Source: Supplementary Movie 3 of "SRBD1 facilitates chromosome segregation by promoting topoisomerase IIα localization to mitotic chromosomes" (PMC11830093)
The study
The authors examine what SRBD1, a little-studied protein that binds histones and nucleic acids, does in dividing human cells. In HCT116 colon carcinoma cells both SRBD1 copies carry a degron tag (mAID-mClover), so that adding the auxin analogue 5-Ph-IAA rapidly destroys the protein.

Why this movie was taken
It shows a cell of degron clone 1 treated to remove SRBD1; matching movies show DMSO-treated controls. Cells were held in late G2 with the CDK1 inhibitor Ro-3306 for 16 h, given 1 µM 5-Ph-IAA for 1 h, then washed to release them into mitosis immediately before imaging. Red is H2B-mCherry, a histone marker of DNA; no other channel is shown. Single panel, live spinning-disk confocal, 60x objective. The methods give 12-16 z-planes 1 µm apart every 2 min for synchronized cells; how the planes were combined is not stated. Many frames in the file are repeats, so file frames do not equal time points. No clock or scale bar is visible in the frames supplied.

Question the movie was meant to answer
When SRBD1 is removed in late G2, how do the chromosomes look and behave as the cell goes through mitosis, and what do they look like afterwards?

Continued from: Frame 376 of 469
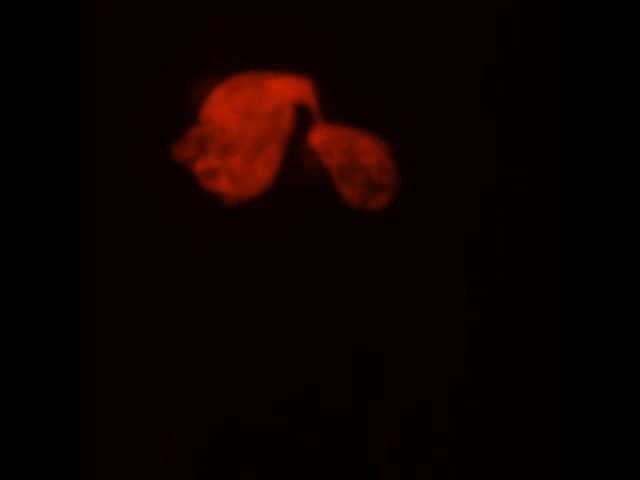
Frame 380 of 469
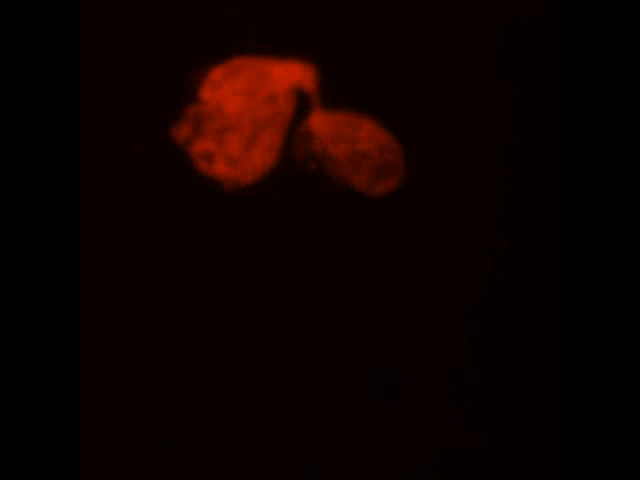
The bridged daughter nuclei keep decondensing over what is probably one new time point (about 2 min), and the link between them still holds. Both nuclei move together and the bridge does not lengthen, so nothing here suggests they are being pulled apart. The strand looks slightly fainter, which could mean thinning chromatin or a small focus change.

The smaller nucleus broadens from a teardrop into a fuller oval, probably through continued swelling and some rolling about its tethered end. The faint H2B beside it is now a dim lobe with a small brighter spot, facing the larger nucleus. Dismissing the earlier faint spot here was therefore probably too strict: this may be a lobe or micronucleus drifting through focus, holding chromatin left out of the main mass.

The large nucleus becomes more mottled, with small dark pockets, as expected during decondensation. Its ring of H2B around a dark centre persists, so it is probably a real structure, either a small unmerged lobe or chromatin around a nucleolus.

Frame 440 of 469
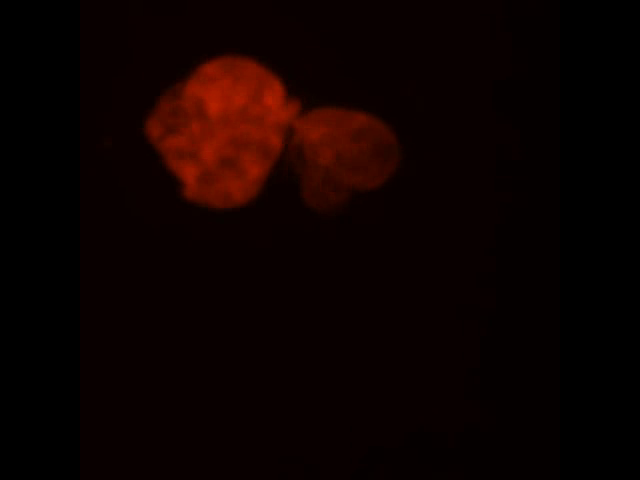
The SRBD1-depleted daughters keep swelling until their facing edges almost touch, and their connection shortens rather than being pulled apart. Over roughly ten time points (about 20 min at 2 min each), the large nucleus grows by about a fifth in outline and its long, hooked beak recedes to a small nub almost touching the smaller nucleus. The centres of the two nuclei do not come closer, so nuclear expansion and withdrawal of the beak close the gap, rather than the daughters moving together. The strand itself can no longer be resolved, so the bridge may persist as a short link or have been cut; no snapping or recoil is seen.

Inside the large nucleus, H2B separates into coarser clumps and dark pockets, as expected when chromosomes decondense and nucleoli re-form. The ring and side lobe blend into its still angular outline.

The faint H2B beside the smaller nucleus grows into a broad, dim lobe attached to it, so my drifting-micronucleus idea was probably wrong. This nucleus ends up two-lobed and dimmer while its total H2B signal changes little, consistent with the same chromatin spread through a larger volume, though focus could contribute. It holds less than a third of the large nucleus's H2B signal, so the unequal, misshapen nuclei persist.

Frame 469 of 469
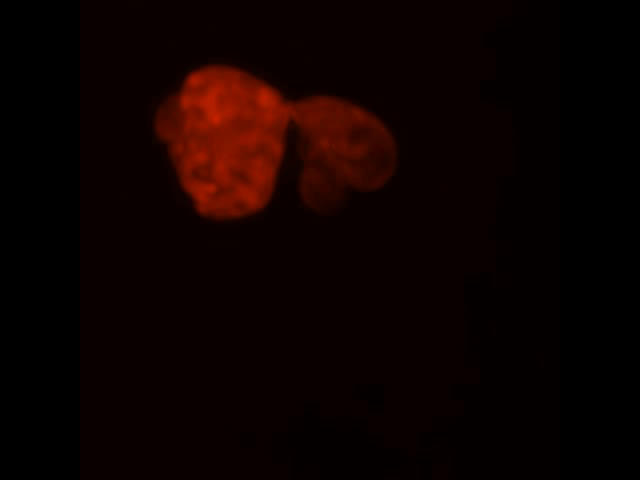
The SRBD1-depleted daughters end the movie as two misshapen, interphase-like nuclei still apparently joined by chromatin. Over about four time points (some 8 min at 2 min each), the nub of the large nucleus becomes a short taper that meets a matching point on the smaller nucleus, with H2B continuous across the narrow neck. The bridge therefore probably shortened rather than being cut, as I had left open, though tightly abutting nuclei could look similar.

The large nucleus narrows, and a dim, rounded lobe stands out on the side away from the neck, so the side lobe I described as blending in had probably not merged. The smaller nucleus stays two-lobed, with dark pockets that fit decondensation and perhaps new nucleoli.

In this cell, chromosomes compacted, congressed and decondensed after SRBD1 removal, but clean separation was never seen. Unresolved sister DNA links remain the likeliest cause; residual cohesion is possible, and attributing this to SRBD1 loss needs the controls.

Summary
Mitosis compacts replicated DNA, aligns it on a spindle and parts the sister chromatids before nuclei rebuild. Times here are estimates from distinct images at 2 min each, because the file repeats frames. After Ro-3306 washout, chromatin in this SRBD1-depleted cell condensed inside a smooth nucleus (frames 1-50). The nuclear envelope probably broke down just before frame 74, when chromosomes formed a rosette. They shortened, gathered around a presumed spindle that rotated repeatedly, and formed a plate that broadened, probably as anaphase began, about 55 min after envelope breakdown (frame 236).

The plate then opened into an oval of fine threads and a ring, as in DMSO-treated cells starting anaphase. Instead of parting, the chromatin closed into a dense mass and stretched without a gap between sister sets (frames 236-290). Within minutes it pinched into unequal, linked masses (frame 302). These decondensed into two lobed nuclei joined by a strand, followed for about 50 min (frames 314-469). The strand shortened as the nuclei swelled and the beak withdrew, and the chromatin still appeared continuous at the end. Entangled sister DNA would explain this sequence, but residual cohesion or faulty spindle attachments could also contribute.

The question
The movie largely answers it for this cell. After treatment to remove SRBD1, chromosomes still compacted into rods (frames 74-110) and aligned (frames 146-236). Alignment was not slow: by the same count, two DMSO-treated cells reached anaphase after about 65 and 95 min. The failure appears in anaphase. In both DMSO cells two clear sets stood apart about 4 min after the threaded oval; here the oval collapsed, chromatin remained joined during exit (frames 290-302), and two unequal, misshapen nuclei stayed bridged (frames 314-363) and apparently connected at the end (frame 469).

An SRBD1-depleted cell of a second clone shows the same order: threaded oval, dense mass, stretching and pinching. This supports an effect of losing SRBD1, although SRBD1 itself is not shown. A few cells cannot give a frequency. Sister chromatids were not resolved, so a defect laid down earlier, before anaphase exposed it, remains possible.

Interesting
First, the daughters differ: one nucleus holds about three times the H2B signal of the other (frames 363, 469), against near-equal daughters in a DMSO cell. One may have received both sister sets of some chromosomes. I am fairly sure of the inequality, less so of DNA content, because focus and projection affect the signal. Integrated H2B through full z-stacks and chromosome FISH would test this.

Second, the bridge shortened instead of visibly snapping (frames 363-469). The centres of the nuclei did not approach, so swelling and withdrawal of the beak account for it better than daughters moving together. Delayed abscission or reversed cytokinesis remain guesses. Membrane, midbody and lamin markers would distinguish these, and Aurora B inhibition would test for an abscission delay.

Third, chromosomes began to open and then closed up (frames 242-278), with arms and loops left projecting (frame 290). Centromeres may have moved poleward while arms stayed linked. Confidence is moderate for the closing up, low for the cause. In a companion movie, an SRBD1-depleted cell also treated with CAP-D3 siRNA, which targets a condensin II subunit, forms two separate sets, so the block may depend on how condensin II shapes mitotic chromosomes. Finer, faster 3D imaging with centromere and telomere labels, plus comparison with topoisomerase II or separase inhibition, could separate entanglement from cohesion.

